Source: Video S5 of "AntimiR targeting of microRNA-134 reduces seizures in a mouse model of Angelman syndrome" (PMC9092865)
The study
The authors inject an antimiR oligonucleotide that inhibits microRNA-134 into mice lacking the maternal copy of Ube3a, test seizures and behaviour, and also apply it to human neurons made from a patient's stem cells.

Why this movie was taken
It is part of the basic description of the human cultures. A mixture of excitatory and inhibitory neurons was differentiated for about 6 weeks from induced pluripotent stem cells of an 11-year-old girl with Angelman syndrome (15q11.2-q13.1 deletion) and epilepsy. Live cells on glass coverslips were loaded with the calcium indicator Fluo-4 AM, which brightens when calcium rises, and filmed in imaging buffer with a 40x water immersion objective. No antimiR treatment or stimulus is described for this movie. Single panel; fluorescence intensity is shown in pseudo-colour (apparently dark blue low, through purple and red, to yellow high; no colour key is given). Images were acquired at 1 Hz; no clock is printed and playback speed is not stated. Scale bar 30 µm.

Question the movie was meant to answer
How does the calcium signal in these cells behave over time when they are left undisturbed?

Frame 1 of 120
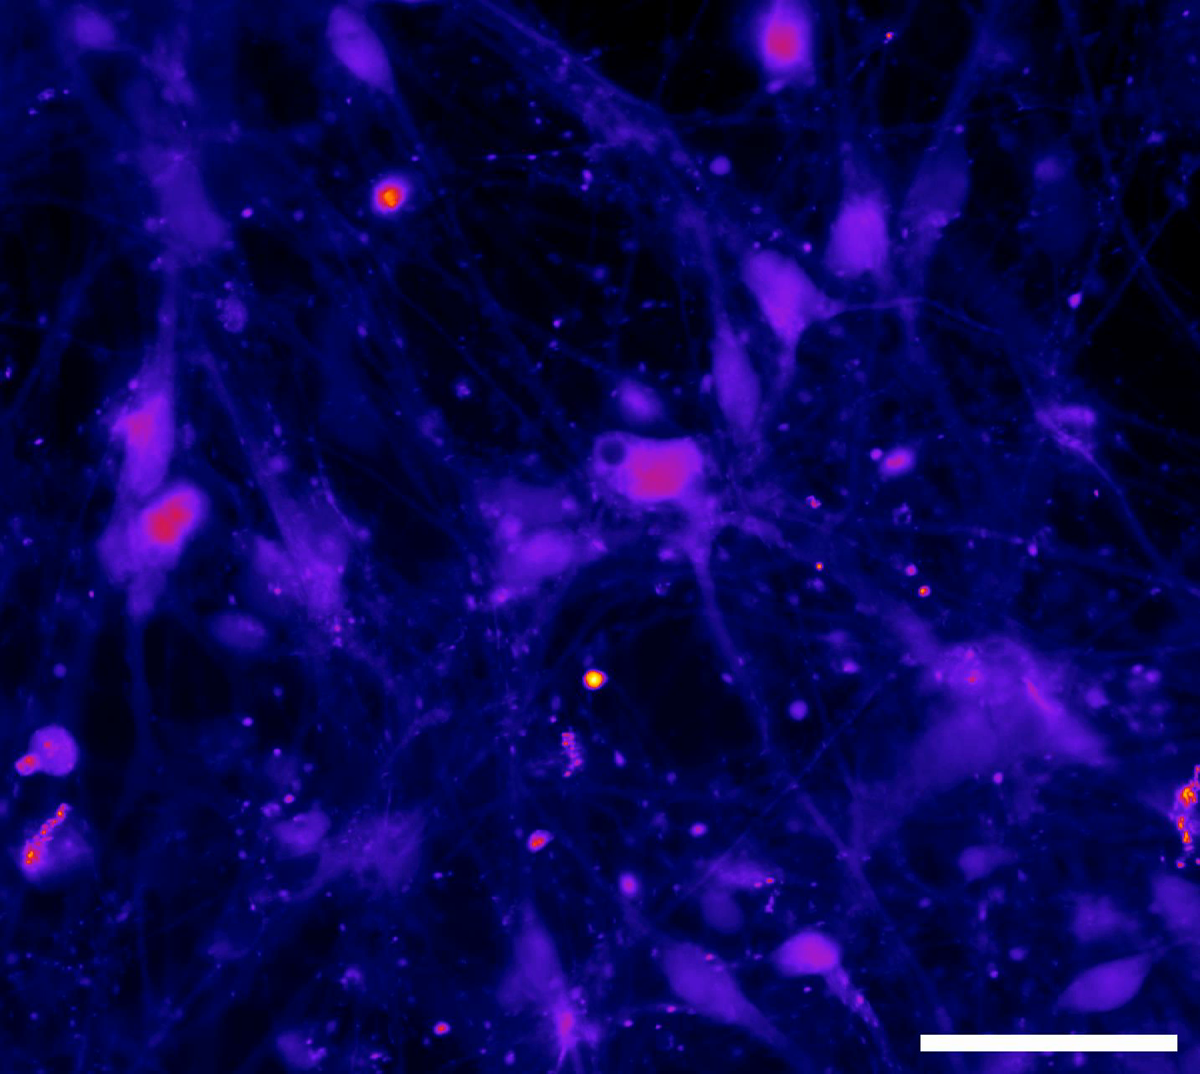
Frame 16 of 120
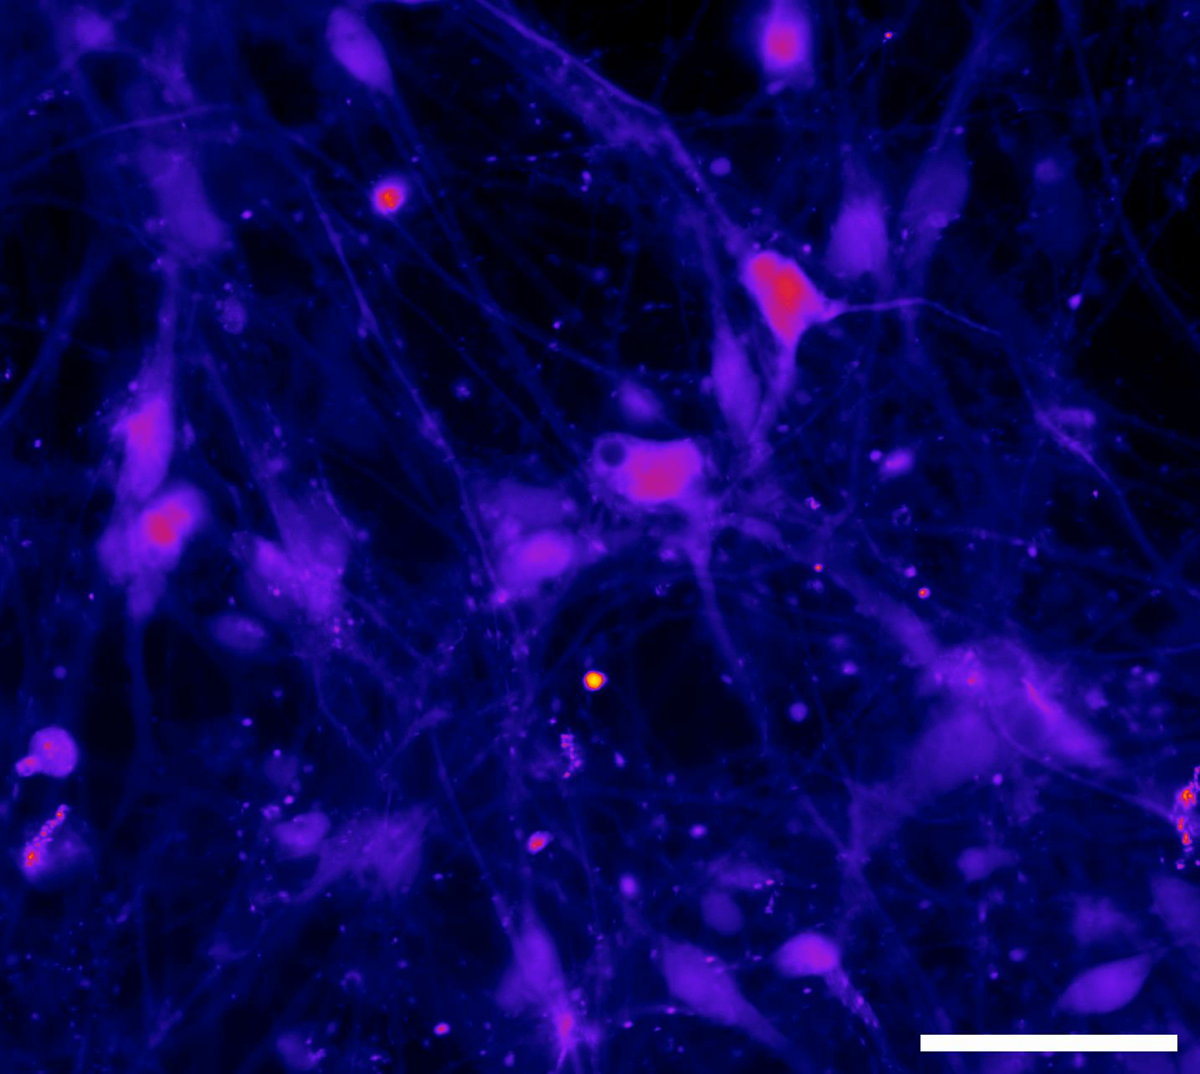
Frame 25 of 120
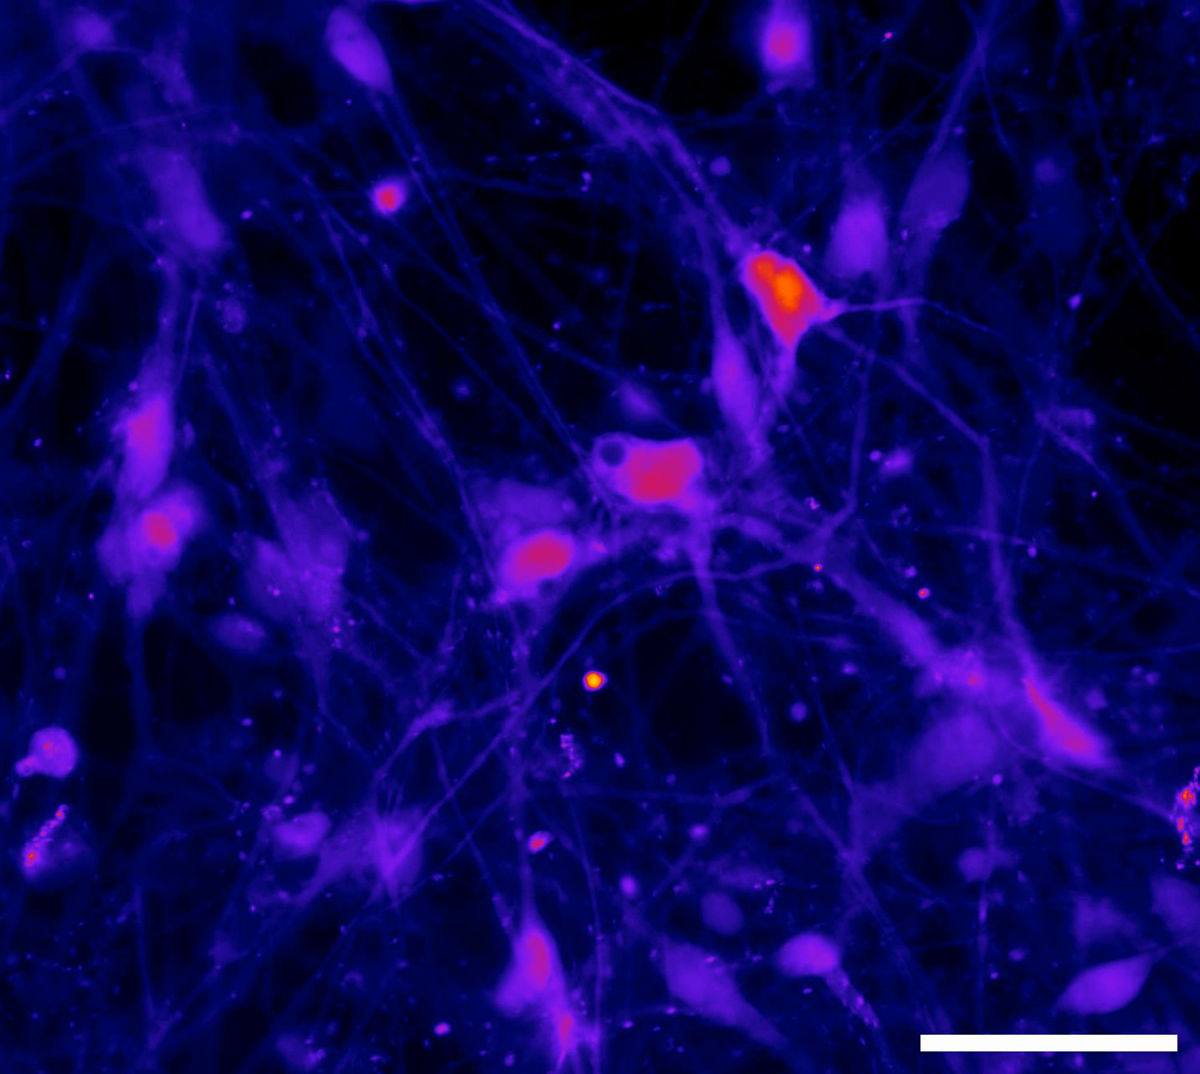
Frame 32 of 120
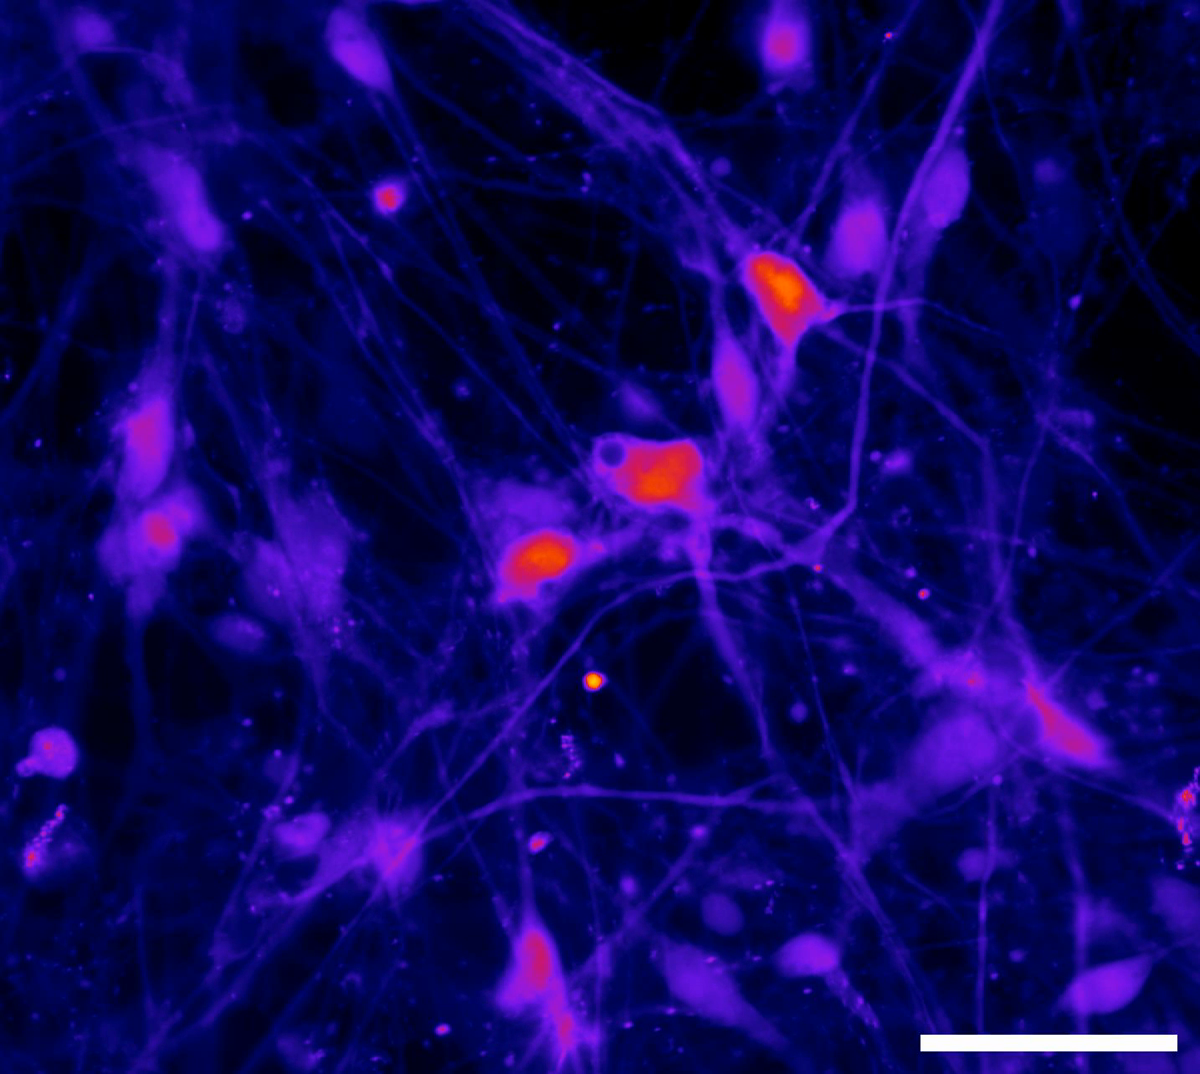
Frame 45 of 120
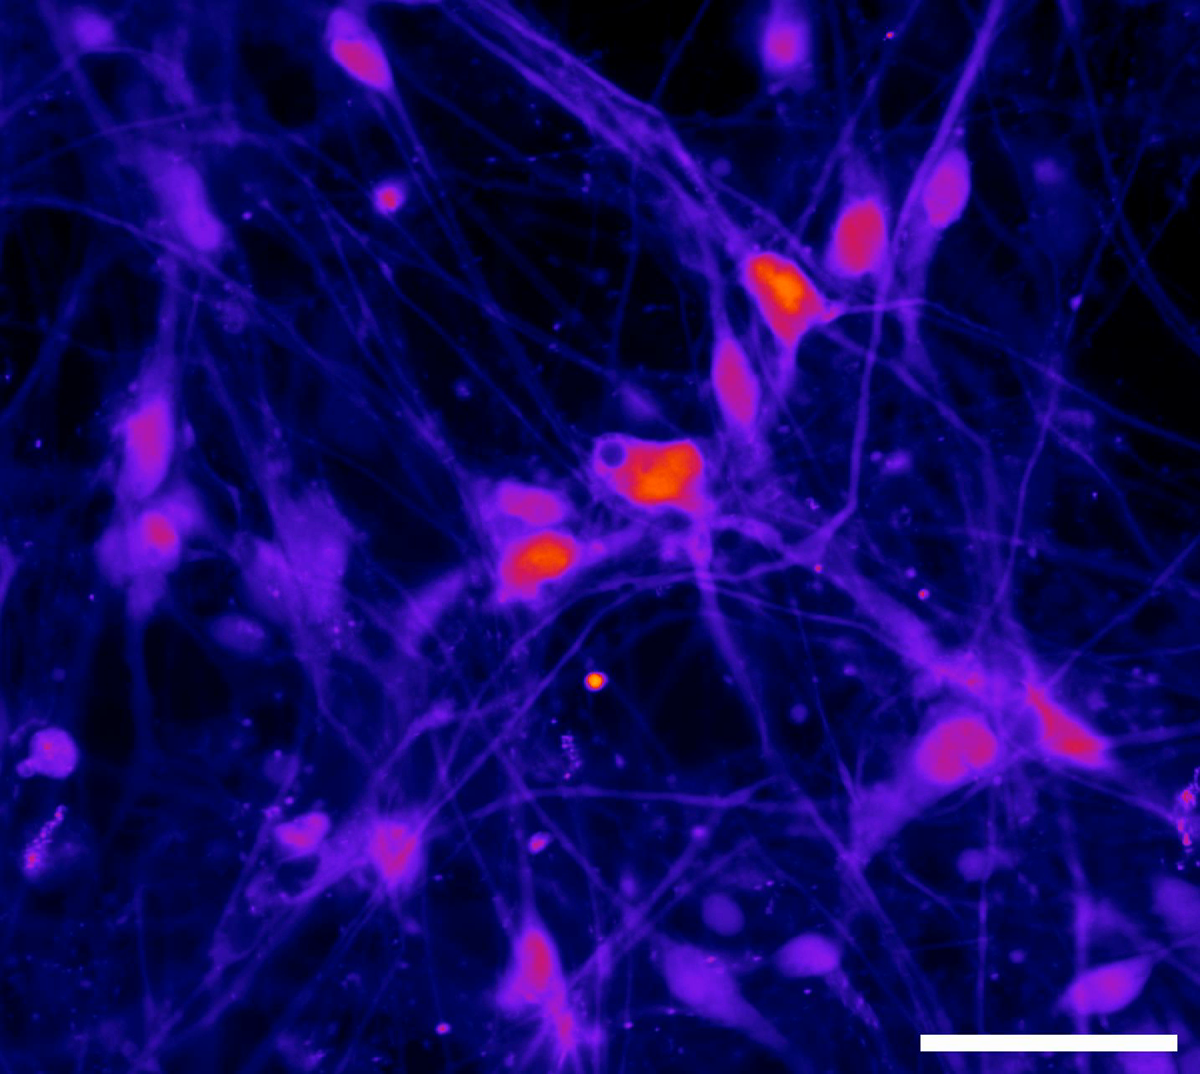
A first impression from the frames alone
Almost every soma makes one slow, unsynchronised calcium elevation after recording begins. Somata join one after another from about frame 9 to about frame 80. They stay high for tens of frames and mostly recover only in part. Spontaneous neuronal transients usually rise abruptly and decay within seconds. One rise per cell, shortly after imaging starts, raises the possibility that illumination, dye by-products or buffer exchange releases calcium or depolarises cells with different latencies. Sustained firing or a depolarised resting state could look the same. The trigger is a guess, but it decides whether the movie shows spontaneous network activity at all.

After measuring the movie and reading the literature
Patient neurons brighten once and stay bright
In the paper's only calcium movie, 25 of 25 responding nerve-cell bodies start dim, brighten once at different times and mostly stay bright for over a minute, but one recording cannot show whether filming conditions or the cells' own activity caused this.

The cause cannot be decided from this movie. There is one recording, with no dark, low-light, blocker or control arm. What can be counted is the behaviour.

All 25 responding cell bodies do one thing: start dim, ramp up at their own time, and stay bright for a median of at least 71 frames. None is above half-maximum at frame 1; 96% are at frame 93. Half-rise runs from frame 16 to 93. Because those cells were chosen for brightness, I re-picked spots from the first six frames alone: 27 of 42 rise, 15 do not, and again none of the risers starts high. So the claim covers most bright cell bodies, not every object.

Does the empty start point to a trigger at the beginning of filming? If cells were independent it would be extraordinary (0 of 20,000 shuffles). But neurons in a network are not independent. Shifting the whole field together produces such an empty start in 8 of 120 positions. One spontaneous field-wide event, caught from its beginning, is therefore still possible, and five of 25 cells begin slightly above their later minimum. I lowered the recording-linked explanation to about 45% and put slow spontaneous activation at about 38%.

Light is a candidate, since debris lost more than half its brightness without defocusing, but onset does not map reliably onto the field centre or onto starting brightness. Buffer transfer or cooling would look the same.

The processes hint at electrical switching: five of seven points on one neurite and three of three on another reach half-rise within a few frames over about 30 micrometres, and 117 of 130 fast-rising spots hold their jump. Membrane voltage was not measured. Thirteen spots are brief, so ordinary firing may be mixed in. Much apparent recovery may be bleaching: after correction by four different specks, at most one of 25 cells falls below half by the end.

The paper presents the recording as typical spontaneous activity. Figure 5B draws peaks about 4-8 s wide that return flat; none of the 25 cell bodies looks like that. The figure may use cells outside the crop or processed traces, so this is a mismatch to explain, not a proven error; my slope explanation failed (7 of 25).

The nearest known result is Fluo-4-induced slow spikes in SCN neurons (PMC2835761); similar human cultures show 6-7 s events (PMC6937972). What is left as new is one more example, and a reason not to use this movie alone as evidence of a working network.

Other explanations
1) Spontaneous slow network activation or sustained firing, one field-wide event caught from its start (about 38%). For: joint-shift test p about 0.07; near-simultaneous neurite points; 13/130 brief spots, two of them at frame 2; depolarised AS neurons published. Against: 25/25 one long episode, far longer than the 6-7 s reported for comparable cultures.
2) Glial or progenitor store-release activity (about 12%). For: slow course, cell types unmarked. Against: neurite rises within 1-2 frames over about 30 um; no spatial order found, though N = 25 gives weak power (Mantel rho 0.06, p 0.20; nearest-neighbour p 0.18).
3) Optical artefact (focus, global scaling) (about 5%). Against: staggered onsets, specks dim while cells brighten, width nearly constant. For: drift of about 3 px, and the display processing is unknown.
4) Fluo-4 calcium-buffering effect could add to 1 or to the best explanation; not separable.

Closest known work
Nearest, opened: PMC2835761, Fluo-4 AM induces 10-100 s calcium spikes in rat SCN neurons, rarely seen with a protein sensor. Same: dye and duration class. Differs: 18% of cells, slice tissue, blamed on dye buffering, not on recording onset. 
Opened: PMC6937972, human iPSC cortical neurons, Fluo-4 2 uM, 1 Hz, transients 6.3 s in controls, about 34% of cells active, TTX-sensitive. 
Opened: PMC5413969, AS iPSC neurons, fewer TTX-blocked transients and depolarised rest. 
Opened: PMC3342170, NT2 neurons, sporadic and coordinated Fluo-4 events. 
Opened: PMC7642238, medium phototoxicity over hours. 
Abstracts only: PMC6751372, PMC6946540, blue light raises activity genes without opsins. 
Left as new: only this example, a staggered one-per-cell plateau in one field of AS neurons, and its mismatch with Figure 5B. Ten keyword searches are not exhaustive.

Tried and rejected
Focus or global scaling as cause: disfavoured. Spatial wave: no support, weak power. Dye-load dependence: none. Light-dose map: not robust. Non-stationarity as proof of a recording-linked trigger: withdrawn, since it depends on cells being independent. Figure 5B as slope signal: not supported (7/25). Partial recovery as firm biology: weakened. First decode returned no output, redone at half resolution. Literature searches in checks gave nothing usable.

